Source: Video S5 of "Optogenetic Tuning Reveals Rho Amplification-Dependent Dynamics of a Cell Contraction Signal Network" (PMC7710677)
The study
The authors combine light-controlled protein perturbation, TIRF microscopy and mathematical modelling in human U2OS osteosarcoma cells to study the signal network of the Rho activator GEF-H1, Rho and myosin that controls local cell contraction.

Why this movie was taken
To vary cytosolic GEF-H1 up and then down in single living cells with LOVTRAP. LOV2 is anchored on mitochondria and holds Zdk1-tagged GEF-H1 in the dark; 427 nm light releases it. The GEF-H1 is the active C53R mutant, which does not bind microtubules. Top row: mCherry-Zdk1-GEF-H1(C53R). Bottom row: Rho activity sensor mCitrine-Rhotekin-GBD, which binds active Rho. Left and right columns are different examples, labelled "activation" and "saturation" by the authors. Colours appear to be an intensity scale. Methods: 30 min of light (shown as 100%), 10 min of three decreasing steps, then 33 min at 0%; the current level is printed. Clock (h:min) runs from -00:05 to 01:13, about 20 s per frame by the clock (legend states 6 frames/min). Scale bar 10 µm.

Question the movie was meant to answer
How do GEF-H1 distribution and the Rho sensor signal behave over space and time as the light is changed, and do the two examples differ?

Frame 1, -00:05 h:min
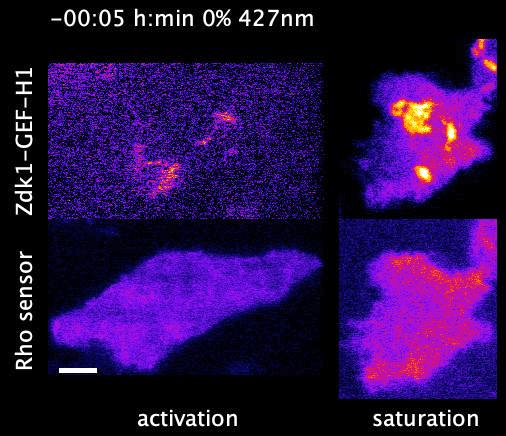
In the dark, both cells hold much of their GEF-H1 captive: LOV2 on the mitochondrial surface binds the Zdk1 tag, keeping this Rho activator away from the plasma membrane. In the activation cell, GEF-H1 shows only as faint, short threads and clusters, probably the mitochondria lying close enough to the substrate to be excited by TIRF. The saturation cell has bright mitochondria-like patches but also a diffuse GEF-H1 signal filling its outline, so a pool probably already escapes capture, perhaps because expression is higher; display scaling may differ between the columns.

Normally GEF-H1 loads Rho with GTP at the membrane, and active Rho drives myosin contraction through ROCK. Other work indicates that active Rho can recruit more GEF-H1, while myosin feeds back to restrain it. The C53R mutant escapes microtubule sequestration, leaving light as the main control over its availability. The sensor's Rhotekin domain binds active Rho, so local Rho activation should concentrate it at the basal membrane.

For now the sensor is fairly even in the activation cell and patchier in the saturation cell, with higher areas near its edges. One frame cannot show whether these are Rho pulses or static differences. Light will test how Rho dynamics depend on the amount of free GEF-H1.

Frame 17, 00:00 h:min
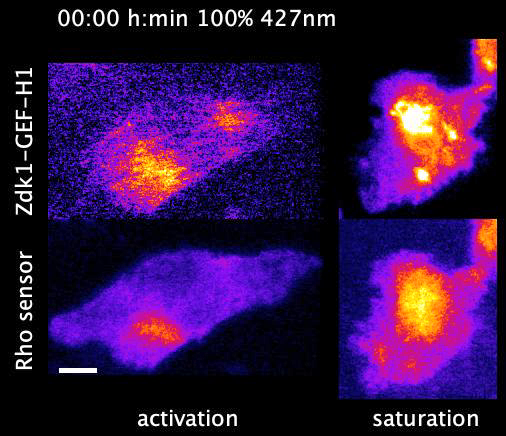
Light frees GEF-H1 from the mitochondria, and the activation cell answers with local Rho activity within about one frame. Through the dark minutes its GEF-H1 stayed in the same threads while the sensor stayed nearly flat. In the first lit frame GEF-H1 brightens around two thread clusters, one in the wide body and one in the arm, and Rho rises over both. Now, 20 s later, GEF-H1 spreads into a broad haze; the arm's Rho has mostly gone, while the wide-body patch, beneath the densest GEF-H1, is stronger. Much of the new signal probably comes from mitochondria too deep for TIRF. Rho may fire at these sites because released GEF-H1 is most concentrated there, with Rho-dependent recruitment perhaps amplifying it; coincident patches cannot separate these.

The saturation cell was already excitable in the dark: active Rho rose at the arm and edges, then as a crescent at the end opposite the arm, which spread into the centre over about a minute and retreated to that end. That settles the earlier question in favour of pulses. Diffuse GEF-H1 rose and fell centrally with this pulse, which supports an escaped pool. Light now adds GEF-H1 centrally, and Rho jumps up in a centre that was quiet 20 s before, without the slow build-up of the dark pulse. Light probably triggered it, although one spontaneous pulse there shows that chance is possible.

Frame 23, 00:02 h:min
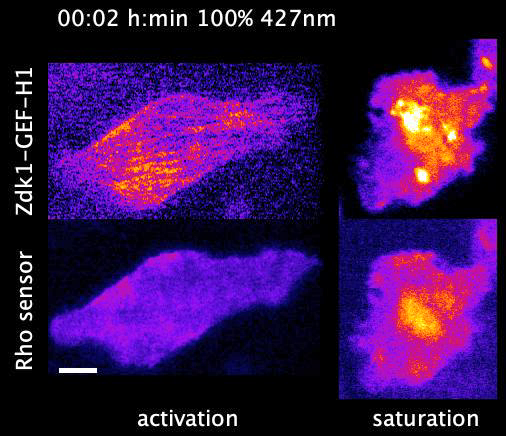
The activation cell's first Rho response is a brief pulse, not a steady answer to GEF-H1. Its patch loses most of its sensor signal within about 20 s and is nearly gone by two minutes, although light stays at 100% and GEF-H1 remains enriched there. So local GEF-H1 density alone does not set Rho activity; delayed inhibition, plausibly through myosin, could end the pulse.

Meanwhile, released GEF-H1 redistributes across the cell, its initial peak flattening as parallel fibres and a line along one long edge appear. Since C53R cannot bind microtubules, these are probably actomyosin bundles, and binding there might hold GEF-H1 inactive. Yet that same edge now shows a weak Rho rise, so GEF-H1 is not silent everywhere.

In the saturation cell, central Rho activity broadens over the first minute, then shrinks while activity rises at opposite ends. GEF-H1 keeps spreading outward. Rho remains dynamic here, with no uniform plateau yet.

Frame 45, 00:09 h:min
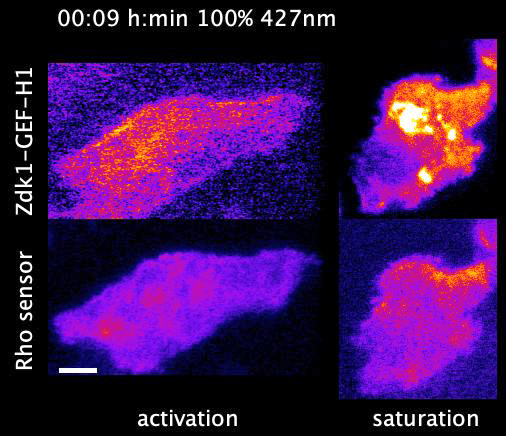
Under steady light, the activation cell's Rho network has become repeatedly excitable. After the first pulse faded, active Rho rose in the lower body at about four minutes, at the tapered end and a lower protrusion at six, then strongly in the wide body at eight, breaking into weaker patches by nine. GEF-H1 flattened as its fibre pattern faded, then gathered anew beneath the eight-minute Rho pulse. Light had freed it long before, so this supports Rho-dependent recruitment over release alone. The enrichment lingers while Rho falls, again fitting delayed inhibition, plausibly by myosin.

The saturation cell also keeps pulsing: Rho activity alternates between its ends and edges and its centre, which fires strongly at six minutes with a matching rise in diffuse GEF-H1, and now peaks along the arm. GEF-H1 rises in the upper part and a side lobe, but its brightest clusters do not match the current Rho peak. One upper flank has drawn in by about 2 µm, probably from Rho-driven contraction. There is still no sustained Rho plateau.

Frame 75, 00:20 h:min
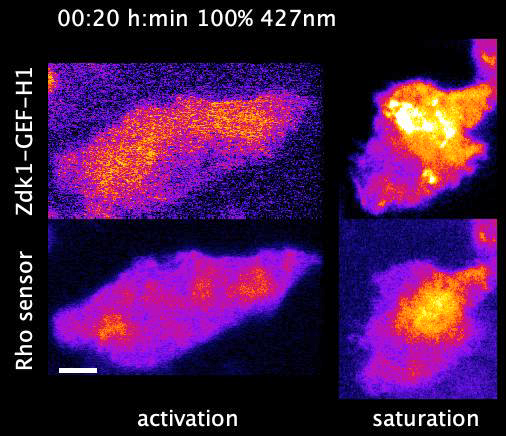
After twenty minutes of steady light, the activation cell's Rho pulses have become stronger and spread to new sites. Two patches in its wide body merged into an intense Rho band at 14 minutes, with GEF-H1 concentrated in the same shape. By 16 minutes Rho had largely fallen while GEF-H1 faded less, again pointing to delayed inhibition. That lag also argues against a simple change in membrane-substrate distance, which should affect both signals together. Now three separate Rho patches are active, one newly in the tapered arm, where GEF-H1 has gathered too, supporting recruitment by active Rho. Sensor signal between patches has also risen. The upper edge is notched, probably through local contraction, but the arm has widened by nearly 2 µm since nine minutes as its lower edge advances, so these pulses are not shrinking the cell as a whole.

The saturation cell fired a strong central pulse at 11 minutes, lost it by 13, showed activity at its arm and opposite end, and is firing centrally again. GEF-H1 brightens centrally with both central pulses, so recruitment probably operates here too. Rho has still not reached a plateau.

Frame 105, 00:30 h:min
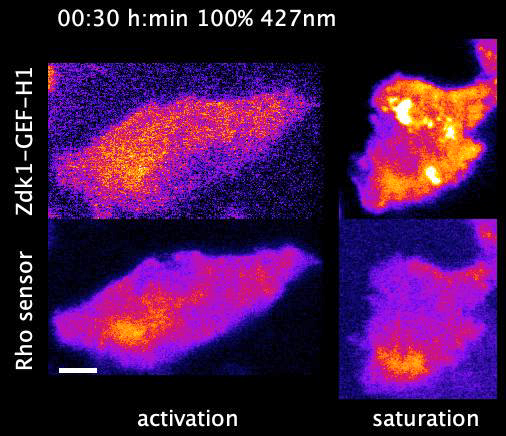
After half an hour of full light, both cells still pulse rather than settling into steady Rho activity, and some sites have fired repeatedly. In the activation cell, the three patches fade, then Rho fires strongly in the wide body at 23 minutes, subsides by 26 and builds there again from 28 minutes. GEF-H1 is densest at this site during both strong pulses and flatter between them, strengthening the case for recruitment by active Rho followed by delayed inhibition. Repeated firing suggests that the site recovers within minutes, though it may also be locally favoured.

In the saturation cell, central Rho activity gives way within about two minutes to activity along one flank and the end opposite the arm, consistent with a propagating wave. After a quieter spell with mainly arm activity, that end fires again. The centre does not: it had pulsed every five to eight minutes in the light but has now been silent for about eight, although GEF-H1 there stays near its level between earlier pulses. GEF-H1 brightens at the active end both times, yet remains high in the upper part where Rho is now low. Mitochondrial retention or local inhibition could explain that mismatch.

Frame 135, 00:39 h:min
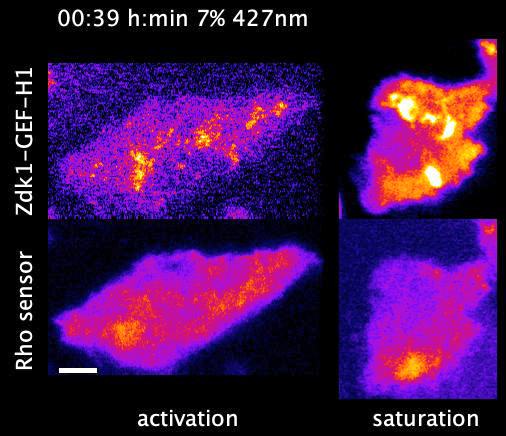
Dimming lets LOV2 recapture GEF-H1, but the activation cell keeps firing Rho as its free pool shrinks. Its strongest pulse so far peaks about 40 s after the step to 40%: Rho surges in the wide body, already rising before the step, and flares at the arm's base in the first dimmed frame, with GEF-H1 gathered under both. A falling pool therefore does not stop firing at once. By 33 minutes Rho has dropped sharply. At 20%, the wide body fires again at 34 minutes and a broad pulse lights the arm base at 36, with only modest GEF-H1 enrichment. Mitochondria-like threads sharpen as the haze dims, mainly at 7%, so recapture appears nonlinear. Rho now persists as weaker patches in the wide body and along the arm. The brightest GEF-H1 probably marks captive rather than active protein, so signal overlap no longer reliably indicates recruitment.

The saturation cell's captive clusters brighten slightly, but much diffuse GEF-H1 remains, probably because expression exceeds trap capacity. Rho there fades and refires mainly at the end opposite the arm, with a side-lobe rise at 36 minutes accompanied by GEF-H1. The centre stays silent. It fell quiet under full light, so dimming did not cause this confinement.

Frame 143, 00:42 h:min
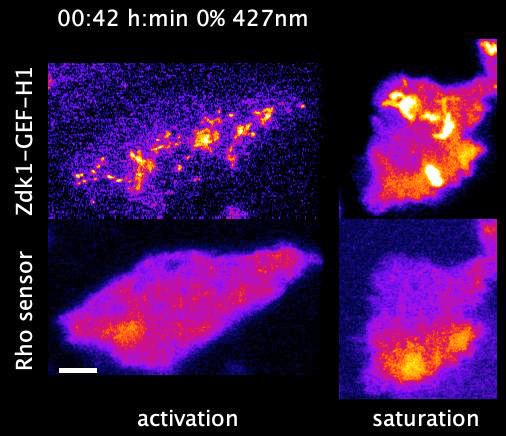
With the light off, LOV2 returns to its Zdk1-binding dark state and the mitochondria take back more of the activation cell's GEF-H1. Its haze falls by roughly half over about two minutes while threads sharpen; LOV2's dark recovery, known from other work to take tens of seconds, fits this. Some haze remains above the level before light. Rho activity in the arm fades, though the tip brightens briefly at 41 minutes before subsiding, and the wide-body patch persists, dimming only slightly. Residual free GEF-H1 or endogenous activators could sustain it; its overlap with captive GEF-H1 does not show recruitment. No strong new pulse has fired.

The saturation cell also recaptures GEF-H1, with its diffuse upper pool visibly falling, yet it remains excitable. Rho at the end opposite the arm nearly disappears by 41 minutes, then the side lobe fires, followed by that end again. Diffuse GEF-H1 stays highest in these two regions, consistent with recruitment from a remaining uncaptured pool. Because the upper pool was largely releasable, mitochondrial retention alone now looks a weaker explanation for its earlier low Rho.

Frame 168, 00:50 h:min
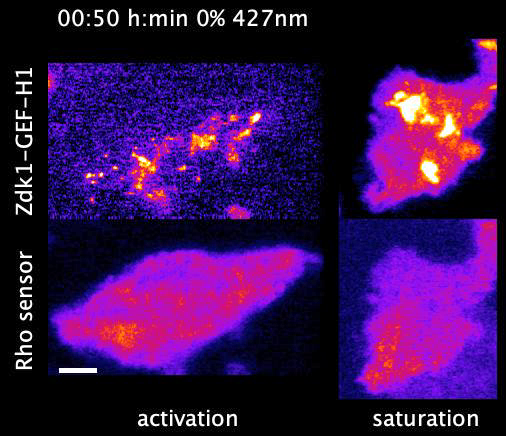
With light off and its GEF-H1 still held on the mitochondria, the activation cell has largely stopped pulsing. Its wide-body Rho patch dims by about 46 minutes and then lingers as a weak rise, with fainter activity in the arm. This separates two behaviours: strong pulses seem to need freed GEF-H1, while the weak remnant could come from residual free GEF-H1 or endogenous activators. The wide end edges outward slightly, perhaps as contractile tension relaxes. The captive threads shift position, probably because mitochondria move.

The saturation cell stays excitable. Its side lobe goes quiet within about a minute, while the end opposite the arm stays active until 48 minutes, longer than most earlier pulses. Activity then appears more centrally at 49 and largely subsides by 50, leaving weak streaks along one flank. Diffuse GEF-H1 at that end falls along with Rho, consistent with loss of Rho-dependent recruitment, though continuing recapture may contribute. The lower edge indents there, plausibly through myosin contraction. An uncaptured pool probably still sustains these dynamics.

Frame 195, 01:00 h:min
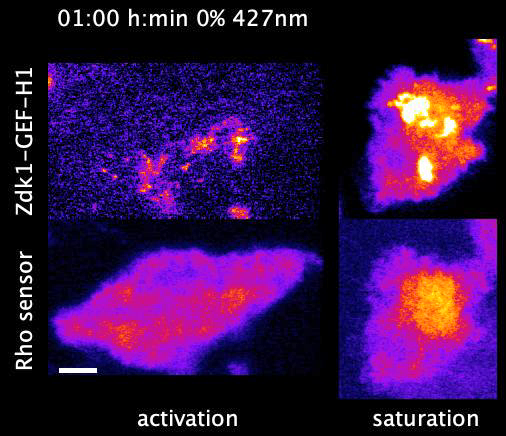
Twenty minutes after the light went off, the saturation cell still generates strong, whole-region Rho pulses, so its uncaptured GEF-H1 alone can keep the network excitable. Rho activity leaves the end opposite the arm as a central patch ignites at 53 minutes. By 55 it covers most of the cell's centre, then collapses by 57, leaving almost the whole cell quiet. A small rise near the side lobe precedes a second strong central pulse at 60 minutes. Diffuse GEF-H1 brightens centrally with both pulses and dims between them, which supports recruitment by active Rho from this remaining pool. The synchronous quiet phase fits delayed inhibition, plausibly by myosin. These are the first strong central pulses since about 20 minutes, in full light: the silence began with GEF-H1 released and ended after recapture, so lack of GEF-H1 is an unlikely cause. The end opposite the arm has also drawn in slightly, probably through contraction.

The activation cell fires no comparable pulse. Weak Rho patches linger in its wide body and at the arm base, so removing most free GEF-H1 abolishes strong pulses but leaves a low activity. Its captive threads dim and shift, perhaps as mitochondria move away from the substrate or mCherry bleaches.

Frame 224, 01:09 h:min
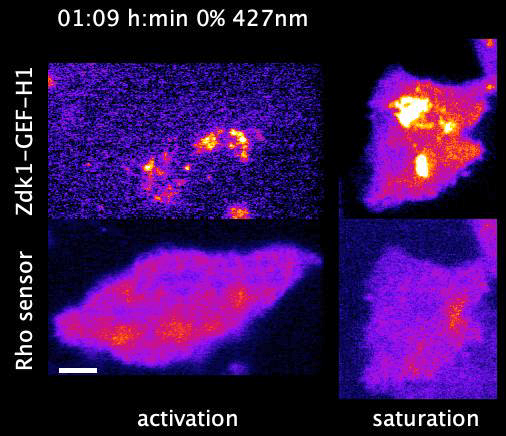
Nearly half an hour after the light went off, the saturation cell's Rho network still cycles between strong firing and near silence. The central pulse breaks up by 61 minutes into activity along the flank and nearer the end opposite the arm. The centre refires at 63, activity shifts toward that end at 64, and most of the cell is quiet by 66. A further pulse, central at 67 and nearer that end at 68, soon collapses, leaving a weak flank streak. Diffuse GEF-H1 rises slightly with each pulse, almost in step with Rho, again favouring recruitment, but it changes far less than Rho. The amount present probably permits firing while fast feedback, plausibly delayed inhibition through myosin, sets the timing. Releasing more GEF-H1 earlier gave no clearly stronger pulses, and the centre later fell silent under it, so this cell may already have been near a saturated response.

The activation cell stays without strong pulses; its weak Rho patches persist, with one slightly raised in the lower body. Its captive threads rearrange and brighten, so mitochondrial movement explains their earlier dimming better than bleaching.

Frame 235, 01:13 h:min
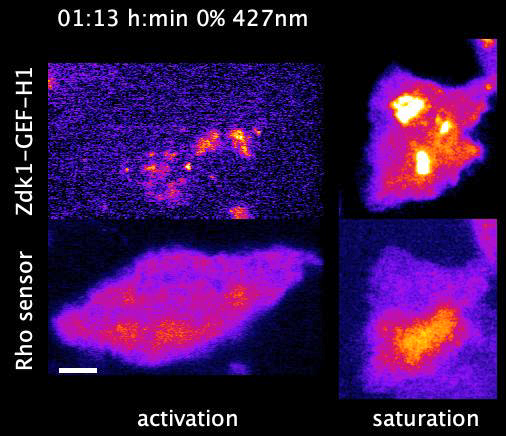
The saturation cell ends the movie by sending a Rho wave through its body, 33 minutes after the light went off. Rho first rises on the flank beside the side lobe, then weakly at the end opposite the arm, and by 71 minutes a separate patch ignites in the upper part. That patch strengthens, stretches into the centre at 72 minutes and settles in the lower body by 73, leaving the upper part quiet. Active Rho probably ignites neighbouring membrane through GEF-H1 recruitment while inhibition, plausibly by myosin, silences the region behind, though sites firing in sequence could look similar. Diffuse GEF-H1 brightens in the upper part, then in the lower body, following Rho and favouring recruitment. The upper part fired before and early in the light, then fell quiet, so its silence was a reversible state rather than a fixed property of the region.

The activation cell keeps only weak, nearly fixed Rho patches, with GEF-H1 still in mitochondria-like clusters. Strong pulsing there thus depended on released GEF-H1, whereas the saturation cell's escaped pool sustains pulsing in the dark.

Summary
GEF-H1 loads Rho with GTP, and active Rho drives myosin contraction. In the dark, mitochondrial LOV2 holds Zdk1-GEF-H1. Before light, the activation cell shows only captive threads and an even Rho signal, whereas the saturation cell also has diffuse GEF-H1 and already pulses.

Light frees GEF-H1 within about a frame at 00:00. The activation cell fires brief Rho pulses over both clusters that release it, and the saturation cell's quiet centre ignites within 20 s, probably in response. Under steady light the activation cell fires repeatedly, with strong pulses at 8, 14 and 23 minutes. GEF-H1 gathers beneath these and lingers as Rho falls, consistent with recruitment by active Rho and delayed inhibition, plausibly through myosin. Local edges notch or draw in, but the activation cell's footprint grows overall.

From 30 to 40 minutes, dimming allows gradual recapture, yet the activation cell fires its strongest pulse just after the first step and still fires at 34 and 36. After light-off its haze falls over several minutes and strong pulses stop, leaving weak patches. The saturation cell keeps much diffuse GEF-H1 and pulses until the end, with a probable wave at 71–73 minutes.

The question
The movie answers this partly. GEF-H1 control is clear in the activation cell: threads at -00:05, haze at 00:09, partial recapture at 00:39 and clusters at 00:50 and 01:13. Its Rho signal changes from even to repeated local pulses, then to weak, nearly fixed patches.

The cells clearly differ. The saturation cell pulses before, during and after light. Its centre pulses every 5 to 8 minutes early in the light, falls silent from about 21 to 52 minutes while the end opposite the arm keeps firing, then pulses again in the dark. Light gives no clearly stronger pulsing and no uniform Rho plateau, so "saturation" probably means a response limit rather than constant activity.

In the saturation cell, GEF-H1 rises more for a given Rho rise in light than in the dark before it, and less again afterwards. Recruitment from the free pool explains this better than constant bleed-through between channels.

One example per type, separate display scaling and captive GEF-H1 in the signal prevent a dose-response curve. Myosin and contraction forces were not measured.

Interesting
1. The activation cell's Rho signal remains higher after recapture (00:50, 01:13) than before light (-00:05), by about half on the display scale and across most of the cell. Some GEF-H1 haze also remains at 00:50. Residual free GEF-H1 or lasting Rho activation could explain this. Confidence is low, since sensor level or membrane contact could also change. Repeat with a non-binding sensor, a membrane marker and longer darkness.

2. The saturation cell's centre is silent from about 21 to 52 minutes although GEF-H1 there is no lower than before light. The upper part, also rich in GEF-H1, quietens too. A model of this network returns from oscillation to a stable state at high total GEF-H1 (PMC11966648); slow local inhibition is another possibility. Confidence in the silence is high, in its cause low, because recovery came 12 minutes after light-off. Image myosin simultaneously, inhibit ROCK or myosin, and compare with cells kept in constant light.

3. The activation cell's strongest pulse peaks at 30 minutes 40 seconds, after light drops from 100% to 40%. The wide body was already rising, but the arm base flares in the first dimmed frame. Chance is quite possible, so confidence in a causal link is low. Repeat the step many times at different pulse phases.

